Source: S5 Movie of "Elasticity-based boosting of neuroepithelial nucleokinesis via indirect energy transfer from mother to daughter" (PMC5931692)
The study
The authors use live imaging, mechanical experiments and simulations to ask how neural progenitor cells in the embryonic mouse cerebral wall coordinate the movements of their nuclei and cell bodies toward and away from the apical surface, where the cells divide.

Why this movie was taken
It is part of the mechanical tests of the apical surface. Cerebral walls from embryonic day 13 mice, electroporated at day 12 with EGFP-ZO1 (green), which outlines the cells' apical ends as a mesh, were mounted in collagen gel and viewed en face. A single short UV laser pulse (349 nm) was aimed at one vertex where cell boundaries meet; the caption says this site is circled in yellow. No drug treatment is mentioned. Images were taken 1 s apart; the first frame is labelled -1 sec. Small magenta and white dots mark surrounding vertices being tracked; the paper does not explain the two colours. The movie ends with the dots plotted on black, without the tissue image or a clock. Scale bar 2 µm.

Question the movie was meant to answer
Do the vertices around the cut site move after the laser pulse, and if so in which direction, how far and how soon?

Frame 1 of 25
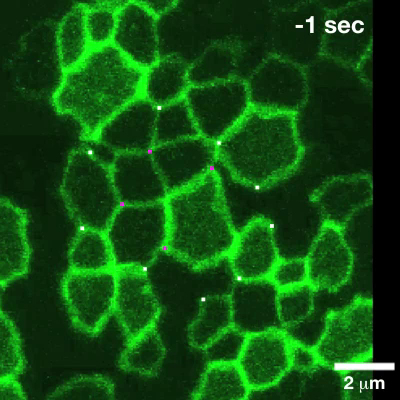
Neural progenitors line the ventricle as a pseudostratified epithelium, and here we look straight down on their apical ends, each only about 1 to 3 µm across. Their nuclei lie deeper and out of view, travelling to this surface to divide and away again afterwards. EGFP-ZO1 marks the junctional belt around each apex. From work in this and other epithelia, that belt ties ZO1 and cadherin adhesions to a ring of actin and myosin II, so neighbouring cells can pull on one another through shared borders. Electroporation reaches only some cells: the dark expanses are probably unlabelled or weakly expressing progenitors rather than holes, and differences in brightness probably reflect expression level.

One second before the pulse the mesh is intact, with continuous borders, mostly polygonal apices and closed vertices. Four magenta-marked vertices surround a central junction where several cells meet, probably the target, although no yellow circle is drawn yet; white dots lie mostly farther out. Fairly straight borders fit a network under tension, but shape alone cannot prove it. Cutting tests this: if the junctions are pulling, nearby vertices should spring outward within seconds; if the apices are compressed, they should move inward; if forces are negligible, they should stay put.

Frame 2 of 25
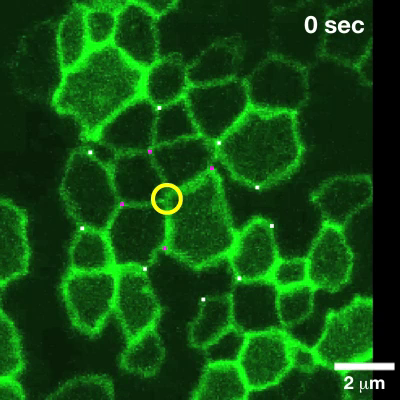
The laser pulse reaches the junction where four borders converge, confirming the target suggested earlier, but at this instant the local junctional belt is only partly dimmed. EGFP-ZO1 inside the circle falls by at least a third, yet the four borders can still be followed to their meeting point and stay as clear as before just outside it. A modest loss confined to the target could be bleaching or the first damage to the belt; what the neighbouring vertices do next will decide.

The four magenta vertices sit at the far ends of these borders, so they are the direct mechanical neighbours of the site; the white ones lie farther out and would report how far any force change spreads. None has measurably shifted, and the surrounding apices keep their shapes. This frame was probably captured during or just after the pulse, so it does not yet argue against tension or compression: viscous drag from cytoplasm and neighbouring cells would spread any recoil over the following seconds.

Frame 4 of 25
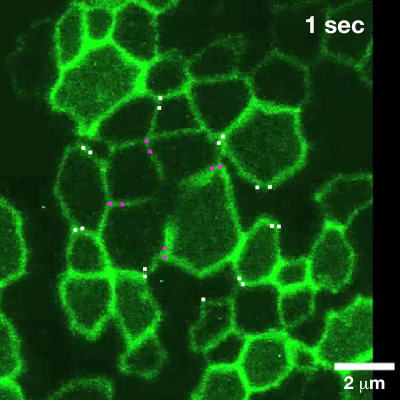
The apical network is recoiling, so the junctions were pulling on one another before the cut. Within one second the four direct neighbours have moved away from the target by roughly 0.3 to 0.35 µm, and the four borders that met there now stop short around a widened gap with almost no EGFP-ZO1. Bleaching alone could not displace vertices, although it may exaggerate the gap.

The vertices farther out also move outward, each in its own direction, by about 0.2 to 0.3 µm in the next ring and 0.15 to 0.2 µm in the three most distant. This rules out simple drift. The distant corner below the site has no new mark yet, but its EGFP-ZO1 borders have shifted about 0.15 µm along with the rest. Tension is therefore transmitted beyond the immediate neighbours, through borders that remain continuous, and its release is felt on every side within a second. Actomyosin contraction in the junctional belts is the probable source: in embryonic day 13 mouse cortex, blebbistatin slows such recoil (PMC8343001). This cut alone cannot separate contraction from passive stretch of the tissue.

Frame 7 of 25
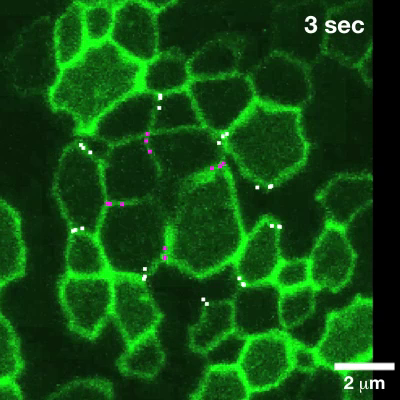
The recoil continues but is slowing, as expected when released tension is damped by viscous drag from cytoplasm and neighbouring cells. The direct neighbours jumped about 0.3 to 0.35 µm by 1 s; over the next two seconds the one at the far end of the upper severed border moves only about 0.15 µm farther outward and the other three about 0.1 µm.

The vertices farther out creep outward by about 0.05 to 0.1 µm. The distant corner below the cut receives its first new mark now, but its borders have been moving since 1 s and stand about 0.2 µm from their start, so it is coupled to the cut like its neighbours.

No vertex returns and the gap stays open, so the belt has not pulled closed, although a faint haze of EGFP-ZO1 has appeared along the gap's left and lower edges. The large apex beside the cut keeps most of its diffuse EGFP-ZO1, which argues against the pulse having burst that cell. Nearby severed corners look rounder, probably because no junction now pulls them to a point.

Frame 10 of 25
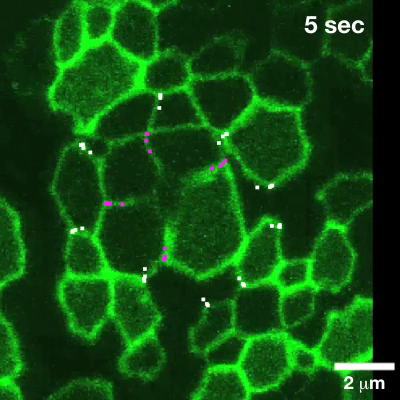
The recoil is nearly spent: the apical network is settling toward a new force balance around the cut. Between 3 and 5 s all four direct neighbours gain only about 0.03 to 0.05 µm, near the limit of tracking, and most vertices farther out gain even less.

The direct neighbours now sit roughly 0.4 to 0.55 µm from where they started, with more than half of that gained by 1 s. A fast release that levels off fits a viscoelastic sheet, in which drag slows the recoil and the surrounding junctions and cell bodies probably resist further opening.

A thin, faint rim of EGFP-ZO1 now borders the gap, running from the upper severed end past the left one to the lower one. It may be ZO1 returning by diffusion or redistribution to borders that were partly bleached, or the margins of the damaged apices coming into view, so some membrane probably still lines the gap. It is not contractile closure: the rim stays about 0.6 µm from the centre of the gap and no vertex springs back. In other epithelia, actomyosin repair usually takes minutes.

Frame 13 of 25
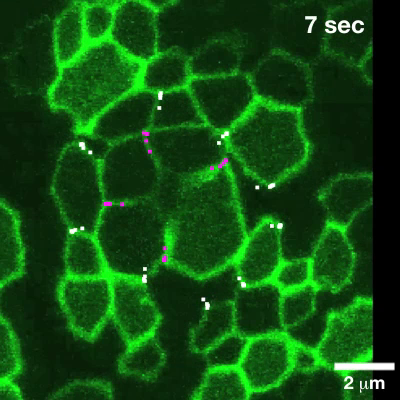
The apical network has now almost stopped moving: between 5 and 7 s the recoil approaches a plateau, so the remaining junctions roughly balance one another around the cut. All four direct neighbours shift outward by less than 0.05 µm. The mark on the upper one jumps sideways, but the borders meeting there do not, so this is uncertainty in placing the mark on a weakly labelled junction and not a change in pull. Most vertices farther out barely move.

The direct neighbours are now about 0.4 to 0.6 µm from their starting points, the next ring about 0.3 to 0.45 µm and the three most distant about 0.25 µm. Displacement thus falls gradually with distance, as expected if taut apices are mechanically coupled across several cells.

The thick severed end beside the large apex stays in place and the faint EGFP-ZO1 rim around the gap persists without drawing inward. Contractile closure is therefore not detectable by 7 s, and the new balance is probably passive.

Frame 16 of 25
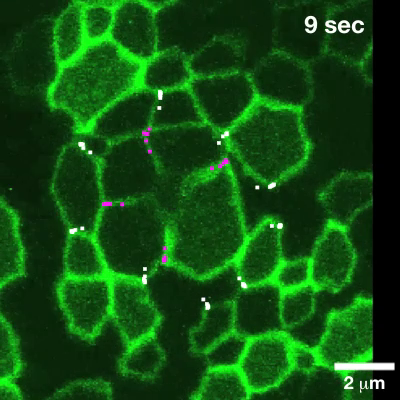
The apical network is holding its new force balance: between 7 and 9 s the tracked vertices, in both rings, move by less than 0.05 µm and none returns toward the cut. The mark on the upper direct neighbour jumps again, but the junction itself creeps only about 0.02 µm and lies about 0.6 µm from its start, so no fresh release of tension needs to be invoked.

At the damaged edge of the large apex, EGFP-ZO1 now forms a more distinct, hooked band where the label had been diffuse. The loosened belt may be curling back or rounding up, though a small focus change could also sharpen it. Faint EGFP-ZO1 still borders the gap, most clearly between the left and lower severed ends, but no border spans its middle. Without inward vertex movement there is still no sign of contractile closure.

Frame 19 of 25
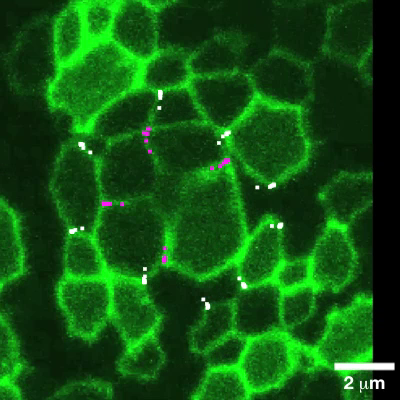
The apical network is still holding its new force balance around the cut, with almost no further recoil. All direct neighbours stay within about 0.03 µm of their last positions, and those farther out do much the same, which is within tracking error. The accumulated tracks show the pattern clearly: an isolated starting dot, then later positions crowded together farther out, as expected when stored tension is released at once and drag and intact junctions then halt the movement.

The hooked EGFP-ZO1 band at the damaged edge of the large apex has become diffuse again, so the earlier suggestion of the belt curling back was probably wrong. The whole mesh also looks brighter and softer, which points to a small focus change.

The faint EGFP-ZO1 rim remains around the gap, but no border crosses it and no vertex returns, so closure is still undetectable at what is probably 11 s; this frame carries no clock.

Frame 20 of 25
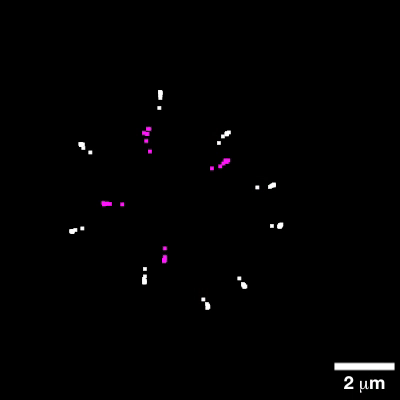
The tracks alone now show what the cut released: all 13 marked vertices end farther from the target, in all directions around it, so apices on every side had been pulling on that junction. Drift or a stretch along one axis would not produce this pattern. The tissue image has been removed and there is no clock, so this is a summary of the recoil rather than a new stage of it, and it says nothing further about resealing.

By their marks, the direct neighbours, starting about 1.5 to 1.9 µm from the cut, moved roughly 0.4 to 0.75 µm. The largest value belongs to the upper one, whose mark wandered on a weakly labelled junction; its borders had moved only about 0.6 µm. Second-ring vertices at about 2.5 to 3.1 µm moved about 0.4 to 0.55 µm, and the three farthest, near 3.6 µm, only about 0.3 µm. Tension is therefore transmitted across several small apices but fades with distance, probably because intact junctions and the attached cell bodies share the load. The tracks cannot tell active actomyosin from passive stretch, although blebbistatin slows recoil after similar cuts in embryonic day 13 mouse cortex (PMC8343001), so myosin probably supplies part of the tension.

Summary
Neural progenitors join their apical ends into a continuous sheet through junctional belts labelled by EGFP-ZO1. In this tissue the apices contract through actomyosin and the whole surface is under tension (PMC5122735), so each cell can pull on its neighbours. At -1 s the mesh was intact, and at 0 s the pulse partly dimmed a junction where four borders met, with no movement yet. By 1 s those borders stopped short around a gap. The four nearest vertices had sprung outward about 0.3 to 0.35 µm, and all the more distant ones had moved too, by about 0.15 to 0.3 µm. Recoil then slowed, was nearly spent by 5 s and only crept on through the last tissue images, probably at 11 s. By then the borders at the direct neighbours had moved about 0.45 to 0.6 µm and those farther out about 0.3 to 0.5 µm. The apical sheet was therefore under tension, and drag and intact junctions probably limited the opening. No vertex returned and the gap did not close, but a faint EGFP-ZO1 rim appeared around it within a few seconds. The hooked label beside the cut at 9 s was probably a focus effect.

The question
Yes: the vertices move outward, in every direction around the cut. More than half of most displacements is complete by 1 s (frame 4). Slower movement follows to about 5 s (frames 7 and 10), then a near-plateau with slow creep (frames 13 to 19). Frame 20 summarises the tracks: all 13 vertices end farther from the site, by about 0.3 to 0.75 µm as marked, with the smallest displacements among the farthest; the largest mark overstates the movement of its junction, which is nearer 0.6 µm. The movie answers direction, distance and timing clearly for this one cut, within tracking error and a 1 s interval that misses the initial recoil speed. It does not show whether the tension is active or passive, or how typical this site is. After similar cuts in embryonic day 13 mouse cortex, blebbistatin slows the recoil (PMC8343001), which favours a myosin contribution.

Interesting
First, a faint rim of EGFP-ZO1 grows around the gap. It is nearly absent at 1 s and clear by 5 s between the upper, left and lower severed ends, about 0.6 µm from the gap's centre, and it does not draw inward. I am fairly sure the label appears, less sure why. ZO1 may be returning to partly bleached borders, or the damaged apices may be rounding up along their margins. A membrane dye and a bleach-only pulse would separate these.

Second, vertices on the far side of the dark expanse to the right of the cut recoil by 1 s, by about 0.2 to 0.25 µm. Unlabelled progenitors may carry tension as labelled ones do, but these vertices are also tied to the site through labelled borders, so my confidence in the route is low. ZO1 immunostaining would reveal the hidden borders.

Third, the intact border running from the upper direct neighbour to the vertex beyond it shortens by about 0.05 µm at 1 s and about 0.1 µm by 9 s. Passive compaction is enough to explain this, since its inner end recoils farther than its outer end, but active contraction is not excluded. I am moderately unsure, because the change is close to tracking error. Measuring many such borders, with and without blebbistatin or ROCK inhibition, could separate these explanations.

